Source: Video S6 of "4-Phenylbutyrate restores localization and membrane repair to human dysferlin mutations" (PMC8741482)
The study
Dysferlin is a muscle membrane protein whose loss causes a muscular dystrophy. The authors put patient mutations into cells and test whether small compounds, including 4-phenylbutyric acid (4-PBA), change the mutant proteins' location and function.

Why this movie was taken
It is the vehicle (DMSO, 24 h) condition for the L1341P mutant, in a set comparing normal and L1341P dysferlin with DMSO or 4-PBA. GREG cells (dysferlin-deficient mouse myoblasts) were transfected with human dysferlin L1341P, sorted for DsRed and differentiated into myotubes. Green is FM1-43, a dye in the bath that normally does not cross the membrane; calcium (1 mM) is present. A 405 nm laser wounds the membrane for 5-10 s; the white arrow marks the wound site. Single-channel confocal view; imaging starts before wounding, frames 1.1 s apart, about 3 min. No scale given.

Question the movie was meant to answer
After the laser wound, does FM1-43 signal inside the myotube change, where, and over what time?

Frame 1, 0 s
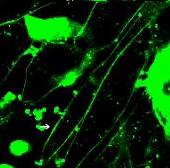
The sheet of differentiated GREG myotubes is intact at the intended wound site and is keeping FM1-43 out. FM1-43 is nearly dark in water and fluoresces once it inserts into lipid, so it draws the sarcolemma as long, thin, roughly parallel lines, while the cytoplasm between them stays dark. The arrow points to one such line, probably the edge of a narrow myotube whose other side is the neighbouring line.

A laser tear would let dye and calcium in together. The dye would then stain internal membranes, so the spread of signal inward reports how long the hole stays open. In healthy muscle, calcium entry drives vesicles and repair proteins to the tear, and dysferlin, a calcium-binding C2-domain protein, helps membranes fuse or patch there. These cells lack mouse dysferlin and carry human L1341P, a patient mutant, with vehicle only; the movie probes whether they can still reseal.

Some cells are already filled with dye, notably the large body beside the parallel myotubes, a blocky cell and several rounded ones. Their membranes were probably leaky or dying before wounding, though long dye uptake by endocytosis could contribute. Small bright clumps near the target are probably blebs or cell debris, and must not be mistaken for wound-induced entry.

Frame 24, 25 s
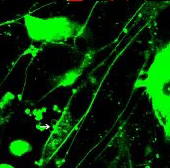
The wounded myotube is now taking in FM1-43, so its sarcolemma has been breached, and it shows no sign of having resealed by 25 s. At about 11 s the membrane line at the arrow abruptly goes dark over a short stretch while the facing line does not, which probably marks the laser bleaching or removing stained membrane. By 12 s a small bright spot sits in the gap, the line refills within about two seconds, and from 14-16 s dye stains the cytoplasm beneath it. Signal beside the wound then climbs about eightfold over its starting level by 25 s. Granules toward the tapered end had already brightened faintly from about 5 s, which could be an early small leak or a slight focus change.

The dye spreads along the cell in both directions, strongly toward the tapered end, and stops at the facing line. That supports these two lines being opposite edges of one myotube; the neighbours stay dark. Its mottled texture fits dye lodging in internal membranes, probably ER and vesicles, while the darker patches may be nuclei or organelles that exclude it.

From about 20 s a faint ring bulges outside the wound, probably a membrane bleb driven by calcium entry. Calcium-triggered repair may have begun, but whether L1341P cells eventually close the hole depends on whether this rise levels off.

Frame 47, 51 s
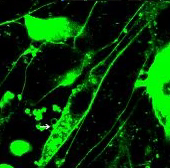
The wounded myotube is still gaining FM1-43 at 51 s, so these L1341P cells show no clear sign of resealing, but the rise is slowing. Beside the wound the signal climbed steeply until about 28 s and only gently afterwards, while cytoplasm toward the tapered end kept brightening and now nears saturation in places. The slowing begins while most of the wound region is still below saturation, so either local membranes are filling with dye or less is entering. Dye already inside could keep moving between membranes after closure, but the rising signal summed over the cell fits continued entry better.

The dye front also advances the other way, skirting a large dark oval that becomes outlined from about 37 s. This is probably a nucleus: it has few internal membranes for FM1-43 to stain, while the surrounding ER and vesicles light up. By 51 s the dye has labelled granular cytoplasm beyond it, and the sarcolemma there has begun to round outward. Such slow spread is expected if membranes capture dye as it diffuses.

The probable bleb at the wound persists as a clearer ring with a dark lumen but hardly enlarges, so it shows no sign of having sealed the wound. Neighbouring myotubes show no comparable filling, which keeps the injury local to this cell.

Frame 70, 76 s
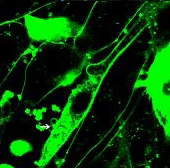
The wounded myotube is still loading FM1-43 at 76 s, but the whole-cell gain since 51 s is only about half that of the previous interval. Near the wound and toward the tapered end, the mottled cytoplasm has merged into near-uniform signal. Saturation there now hides further gain, so the better evidence is the continued brightening around and beyond the nucleus, which includes the start of the thin part of the cell, although redistribution of dye already inside could contribute. The slowing therefore neither shows nor excludes resealing.

Beyond the nucleus, the sarcolemma steadily rounds out from an angular edge into a smooth bulge. Its interior stays much darker than the dye-filled granular cytoplasm beside it, suggesting a bleb with few internal membranes. Ion and water entry probably swells the cell, and calcium-activated proteases such as calpains may loosen the membrane from its cortex. Pressure from contraction is another possibility.

Small dye-lined rings beside the nucleus are probably swollen vesicles or vacuoles. The bleb at the wound hardly grows, and neighbouring myotubes remain unfilled.

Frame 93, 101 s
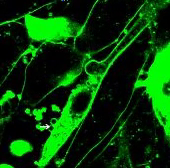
The wounded myotube keeps bulging and loading dye at 101 s, nearly 90 s after entry began, and gives no clear evidence of resealing. Cytoplasm around the nucleus keeps brightening: the separate dye-lined rings on its far side are increasingly lost in a continuous bright rim, which narrows the dark nuclear oval. Gain in the cell body is now modest, but near-saturation beside the wound means this cannot be read as a plateau. The thin part of the cell beyond the bulge, still far from saturation, brightens as fast as before, so dye is spreading steadily away from the loaded region.

The clearest change in shape is in the bulge beyond the nucleus, which expands gradually outward and gains a narrowed shoulder where it meets the thin part of the cell. That shape supports a bleb, with fluid pressure pushing out membrane that has come off its actin cortex; in other cells, blebs form this way at local cortical defects (PMC7817837). Faint dye-stained material now shows inside, probably membranes or vesicles moving in from the cytoplasm.

At the wound the first small bleb is essentially unchanged, but a second, smaller ring takes shape beside it at the arrow by about 89 s. Nearby cells show no new filling.

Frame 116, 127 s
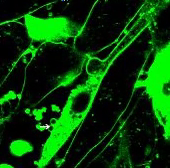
The wounded myotube is still leaking or redistributing dye at 127 s, but change in its body has slowed. Cytoplasm around the nucleus brightens slightly and the rim encroaches on its dark interior, while the wound region is too near saturation to report further entry. The thin part beyond the bulge does not slow: it keeps brightening at about its earlier pace. The slower gain in the body could mean that dye-binding membranes are filling up or that entry is falling, so it does not demonstrate resealing, and the loaded body could supply the thin part even through a closed membrane.

The large bulge now changes shape more than it grows. Its outer side flattens and draws back slightly while its crown rises away from the nucleus, most clearly after 118 s. Fluid pressure is probably shifting a weakly anchored membrane, perhaps against the neighbouring process. Its interior gains faint stained texture, consistent with membranes or vesicles entering it, though unwounded cells also change subtly, so a focus shift may contribute.

On the wound side of the nucleus, a few round dark spaces become sharply outlined, probably vacuoles swelling as ions and water redistribute, or existing ones revealed as stain fills in around them. Both rings at the wound persist, and neighbouring myotubes still exclude the dye.

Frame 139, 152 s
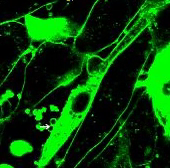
The body of the wounded myotube is now changing slowly, and its clearest dye gain lies away from the tear. Cytoplasm between the nucleus and the large bulge fills in from granular to nearly continuous staining, and the whole thin part of the cell beyond the bulge keeps brightening along its length at an undiminished pace. This fits FM1-43 slowly reaching unstained membranes, but dye already inside could spread this way even after closure. With the wound region near saturation, neither resealing nor continued leakage can be shown here.

The bulge keeps reshaping: its outer side draws in slightly while its crown rises into a blunter, more angular peak, and stained granules gather near its base. Fluid is probably redistributing under weakly anchored membrane as organelles move in. Some unwounded cells also sharpen or fade, so focus drift probably contributes to the new texture, though the gain in the thin part is much larger than theirs.

The dark nuclear oval narrows a little more, the two small rings and the vacuoles beside the nucleus persist, and neighbouring myotubes remain unfilled.

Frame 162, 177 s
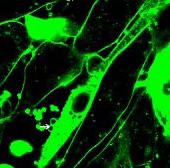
Dye is still travelling along the wounded myotube at 177 s, although the body of the cell has nearly stopped changing and holds its load with no visible loss. The thin part beyond the large bulge brightens along its whole length, as fast as in earlier intervals, and bright staining builds up at its far end, where it meets a wider cell body. Whether that body is the same myotube or an adjoining cell cannot be told here. Stained granules thicken slightly at the base of the bulge, and a few dark specks near the wound fade. This fits FM1-43 still reaching late-stained membranes, whether fed by a small leak or by the loaded cytoplasm. The bulge has largely stopped reshaping, so pressure and cortical tension may be near balance. The two small rings persist at the wound, and the nuclear interior stays nearly dark.

Other neighbouring myotubes shift mainly in sharpness and still exclude dye, which supports a local breach rather than general leakiness. Overall, the prolonged rise after about 12 s is what poor resealing would produce in L1341P cells, but late saturation hides whether the hole ever closed. Attributing this to the mutation requires the normal-dysferlin movie, and any 4-PBA benefit requires the treated one.

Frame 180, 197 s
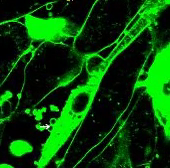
The wounded myotube has not reached a steady state: dye is still moving out along its thin part at 197 s, while the cell body changes little. The thin part beyond the bulge has brightened at an almost constant pace since about 50 s and is still rising. A body already loaded with dye could sustain such spread without any further leak, so it does not show that the hole is open. Elsewhere the gains are small: stained material thickens slightly inside the large bulge and a few dark specks near the wound fade. The vacuoles beside the nucleus remain dark-centred. The bulge keeps its shape and the two rings at the wound persist, so neither further swelling nor visible retrieval of blebs is under way.

Fine texture along unwounded neighbours shifts a little, probably from slight focus drift, and their interiors stay dark. Three minutes after entry began, the near-standstill in the body could reflect a closed hole, filled binding sites or detector saturation. It therefore does not show late resealing; the long early rise remains the informative evidence of poor repair.

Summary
Muscle membrane keeps FM1-43 out until it is torn. Dye then enters with calcium and lights up internal membranes, so a continuing rise suggests delayed closure. In healthy muscle, calcium drives dysferlin-assisted resealing. Here the GREG myotube carries only L1341P human dysferlin, with vehicle; in other muscle cells this mutant fails to reach the sarcolemma and accumulates inside (PMC3502493).

The myotube largely excluded dye through 10 s. At about 11 s the membrane at the arrow went dark, at 12 s a bright spot appeared there, and by 14-16 s dye was staining the cytoplasm beneath it. Dye filled the cell toward its tapered end and, by 51 s, had passed a dark oval, probably a nucleus. The rise was steepest at about 20 s and slowed from then on, partly because cytoplasm near the wound approached saturation by 76 s. Two small blebs formed at the tear, the first from about 20 s and the second by 89 s. A large bulge swelled beyond the nucleus from about 40 s to 101 s, then reshaped and largely settled by 177 s. By then the cell body was nearly steady, but the thin part beyond the bulge kept brightening at a constant pace from about 50 s to the end. Most neighbours did not fill comparably.

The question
Yes. FM1-43 signal rises strongly inside the targeted myotube, beginning at the wound at about 12-16 s and spreading in both directions along the cell. The 0 and 51 s frames show the change from exclusion to filling; 101 and 152 s show it extending around and beyond the nucleus; 197 s shows no visible loss and dye still advancing along the thin part. The movie answers whether, where and when clearly. It only partly answers whether the membrane resealed: the prolonged rise suggests poor repair, but saturation and spread of dye already inside hide any closure. In the three companion myotube movies (by file order, normal dysferlin with either treatment and L1341P with 4-PBA), the targeted cells gained much less stain, one of them none. That fits a repair defect, but with one cell per condition and wounds of unknown size it does not prove an effect of L1341P or 4-PBA.

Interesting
1. The largest bulge forms beyond the nucleus, far from the tear. Calcium or osmotic swelling may detach membrane from weakened cortex there. I am fairly confident it is a bleb, less so of the cause. Test with an actin-cortex marker, a calcium reporter, calpain inhibition and raised osmolarity.

2. The presumed nucleus stays nearly dark while its bright rim closes in, and the dark area roughly halves between 76 and 197 s. The darkness probably reflects few internal membranes rather than an intact barrier, since FM1-43 is small enough to pass nuclear pores. The narrowing could be dye filling perinuclear membranes, blur from above and below, or true nuclear shrinkage. Confidence is moderate. Test with a DNA stain, an ER marker and a soluble dextran too large for the pores.

3. Rings also appear on or near unwounded cells, from about 51 s beside a branched process and above the blocky filled cell, and a rounded filled cell gains a side bump by about 100 s. These could be stress blebs, from culture conditions or signals released by the injured cell, or structures drifting into focus. A bulge also grows on an untargeted cell in one companion movie, so they need not depend on this wound. Confidence is low. Test with z-stacks, unwounded fields under the same imaging, and ATP-receptor blockade.

